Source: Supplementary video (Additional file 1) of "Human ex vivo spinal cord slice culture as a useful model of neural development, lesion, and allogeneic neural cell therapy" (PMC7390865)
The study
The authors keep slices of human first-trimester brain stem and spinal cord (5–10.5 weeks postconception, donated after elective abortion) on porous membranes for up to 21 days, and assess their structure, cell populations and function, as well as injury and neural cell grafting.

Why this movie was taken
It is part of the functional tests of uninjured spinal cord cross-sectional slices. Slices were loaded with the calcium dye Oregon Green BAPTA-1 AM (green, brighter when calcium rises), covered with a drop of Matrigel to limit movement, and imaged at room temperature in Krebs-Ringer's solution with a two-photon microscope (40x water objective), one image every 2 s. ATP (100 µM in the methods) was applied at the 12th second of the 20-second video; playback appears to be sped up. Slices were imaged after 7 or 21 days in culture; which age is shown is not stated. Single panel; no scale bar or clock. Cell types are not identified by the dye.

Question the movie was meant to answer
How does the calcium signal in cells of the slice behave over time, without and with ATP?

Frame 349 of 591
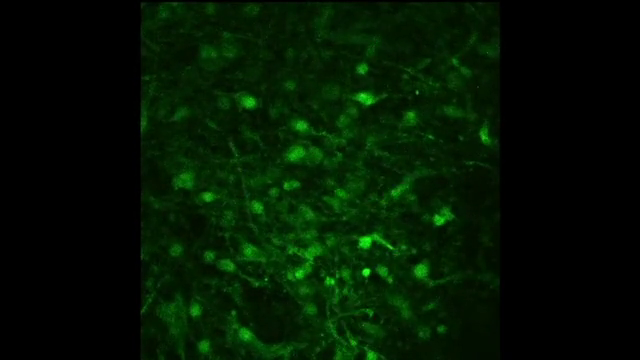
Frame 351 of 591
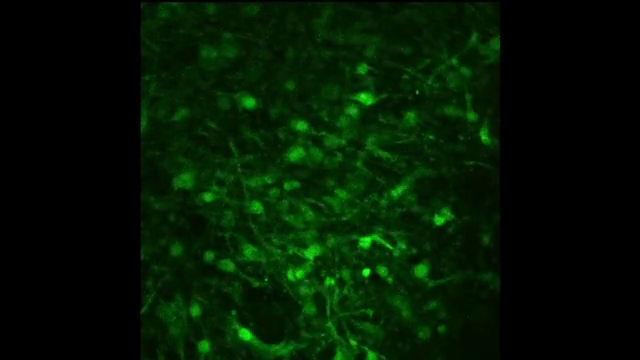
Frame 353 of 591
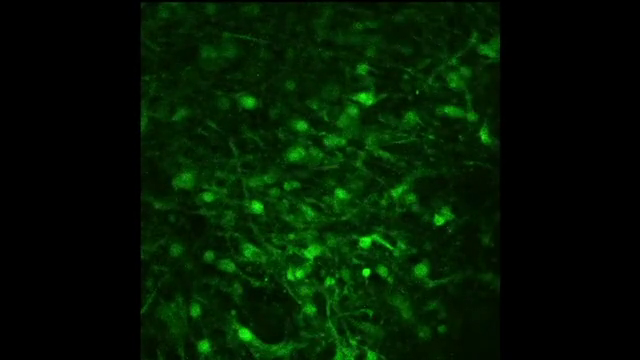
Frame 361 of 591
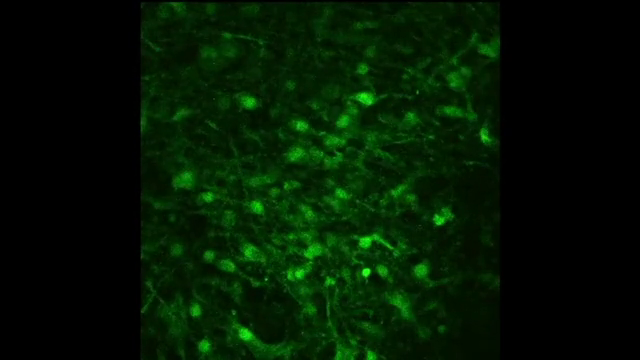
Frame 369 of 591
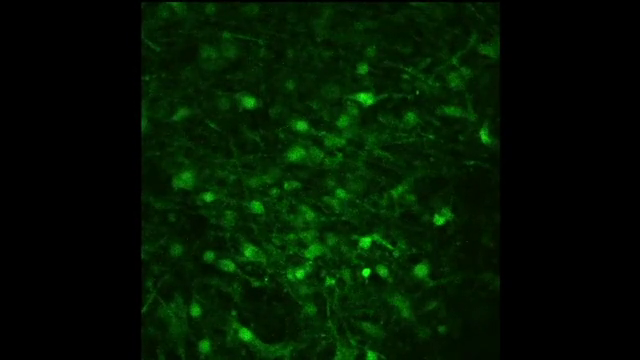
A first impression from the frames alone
Calcium repeatedly starts in a distal process and reaches the soma several cell diameters away. The bent distal segment brightens before the oval soma in all three events (about 347 before 350, 411 before 413, 497 before 506). The connecting stretch fills in between at 413 and 505-506. The lead is not fixed and is longest in the third event, so a delayed soma signal after one action potential fits less well than a regenerative wave of ER release with a distal trigger zone. A fixed distal initiation site in a human first-trimester spinal cord cell would be notable, because it would mean the process, not the soma, detects ATP or local input. Two touching cells remain possible.

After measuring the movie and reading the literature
Calcium rises in a process before the soma
In one cultured slice of human first-trimester spinal cord, what looks like a single cell raised calcium in a process about 40 micrometres from its cell body in 3 of 3 large events, with the body following 3 to 13 seconds later, and a neighbouring cell showed the same order in 4 of 5 events that could be timed.

What is missing comes first: no fill, stain, z-stack or drug shows that this is one cell, what kind it is, or what mechanism acts. What can be seen is timing.

A bent process in this human cord slice raised calcium before the oval soma it appears to serve in 3 of 3 large events after ATP, by about 3, 4 and 13 s; the order held at every threshold. Matching the second cell's spikes to Fig. 4c gives 2 s per unique image, and the figure's scale bar puts the bend 41 um from the soma.

The link between the parts is strong. Difference images show one tapering band from soma to bent segment. Of 20 blocks active in both later events, 18 belong to this structure. The round soma touching the bend does not respond in them.

The form is mostly a step. In the first two events the bent segment and adjoining process rise together; after a pause at a thin stretch, the rest of the process and the soma rise together. Only the third event shows graded progress, about 3-4 um/s, with the soma creeping up before it jumps. This suggests two compartments, the second needing to reach a threshold. Store release would do this but is untested.

A neighbouring cell rose process first in 4 of 5 timeable events, two before ATP; its first ATP response was synchronous, which shows the method can return no lag. So added ATP is not needed for the order in that cell.

Several measurements speak against a stronger claim. Weak rises stay on one side of the main cell. The first event is muddied by ATP lighting a fibre on the soma's far side. An automatic screen found no general rule during the ATP response: 5 far end first, 2 together, 3 thick part first, of 10, with cells merging. A fixed trigger point is unresolved, because the bent segment rises as a whole. Two coupled cells remain possible, at nearly one in four.

The paper mentions activity in somata and processes but measures no order between them; Fig. 4 plots other cells. The nearest known result is process-to-soma spread over seconds in mouse hippocampal astrocytes (PMC11089000). What is new is the tissue and the single-event timing, in two cells of one slice. Radial glia or astrocytes are a reasonable guess, since nestin and GFAP fibres fill such slices, but only a guess.

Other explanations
1. Two cells in contact or coupled, the distal one firing first (about 23%). For: the break lies at the same thin place each time; each side can rise weakly alone. Against: smooth taper across the break, graded half-times in E3, 18 of 20 co-firing blocks. Not excluded.
2. Soma fires first outside the plane, or the wave enters the plane late (about 5%). Against: the soma is in view and all thresholds agree. Volume imaging needed.
3. Process belongs to the round soma. Rejected: that soma is flat or falling in E2 and E3.
4. Artefact of drift, splice, duplicates or compression (under 3%). The jumps precede E1; drift within events is about 0.1 px; the same method gives 0.2 s in the second cell's ATP response.
5. The same input reaches both, and the thin process rises faster because of its high surface-to-volume ratio (about 10%, overlapping with the one-cell reading). Fits E1; poor for E3 with its 8-13 s lag and abrupt late jump.
6. Passive diffusion of calcium. Poor: the soma rises sharply to equal or greater amplitude.

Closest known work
Nearest, PMC11089000 (opened): awake mouse hippocampal astrocytes; calcium moves from distal processes to the soma over seconds, conditionally, with some events failing to reach the soma. Same: direction, seconds-long delay, threshold-like entry. Differs: adult mouse, identified astrocytes, arousal and noradrenaline, mostly averaged maps. Left as new: tissue (human first-trimester cord), single-event timing, a delay placed at one thin stretch.
PMC8806189 (opened): developing mouse Mueller glia; processes and stalks are distinct calcium compartments. No soma lag in the passages read.
PMC8706707 (opened): zebrafish cerebellar radial glia; spreading events, maximal velocity 10 um/s at 3 dpf and 40-60 um/s later. No process-before-soma order in the passages read.
PMC8547100 (opened): mouse embryonic spinal organotypic slices; astrocyte transients blocked by thapsigargin; somata only.
PMC4300085 (abstract in search only): model of abortive and propagating waves.
PMC4861979 (abstract in search only): human CNS cultures, purinergic waves between astrocytes.

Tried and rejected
Drift or splice as cause. Round soma as owner of the process. Chance coincidence. A uniformly travelling wave: a step in E1 and E2, graded only in E3. ATP sensing as the reason for the order (second cell before ATP). Obligatory distal trigger: weak one-sided rises. A field-wide process-first rule: not found. The automatic screen gave 9 far-first, 5 within 1 s and 5 thick-first of 19 detections, but it is coarse: cells merge under ATP; in 2 of the 5 thick-first cases it took the second cell's crescent process for its soma; and it missed E3's lag because the distal part was already bright.

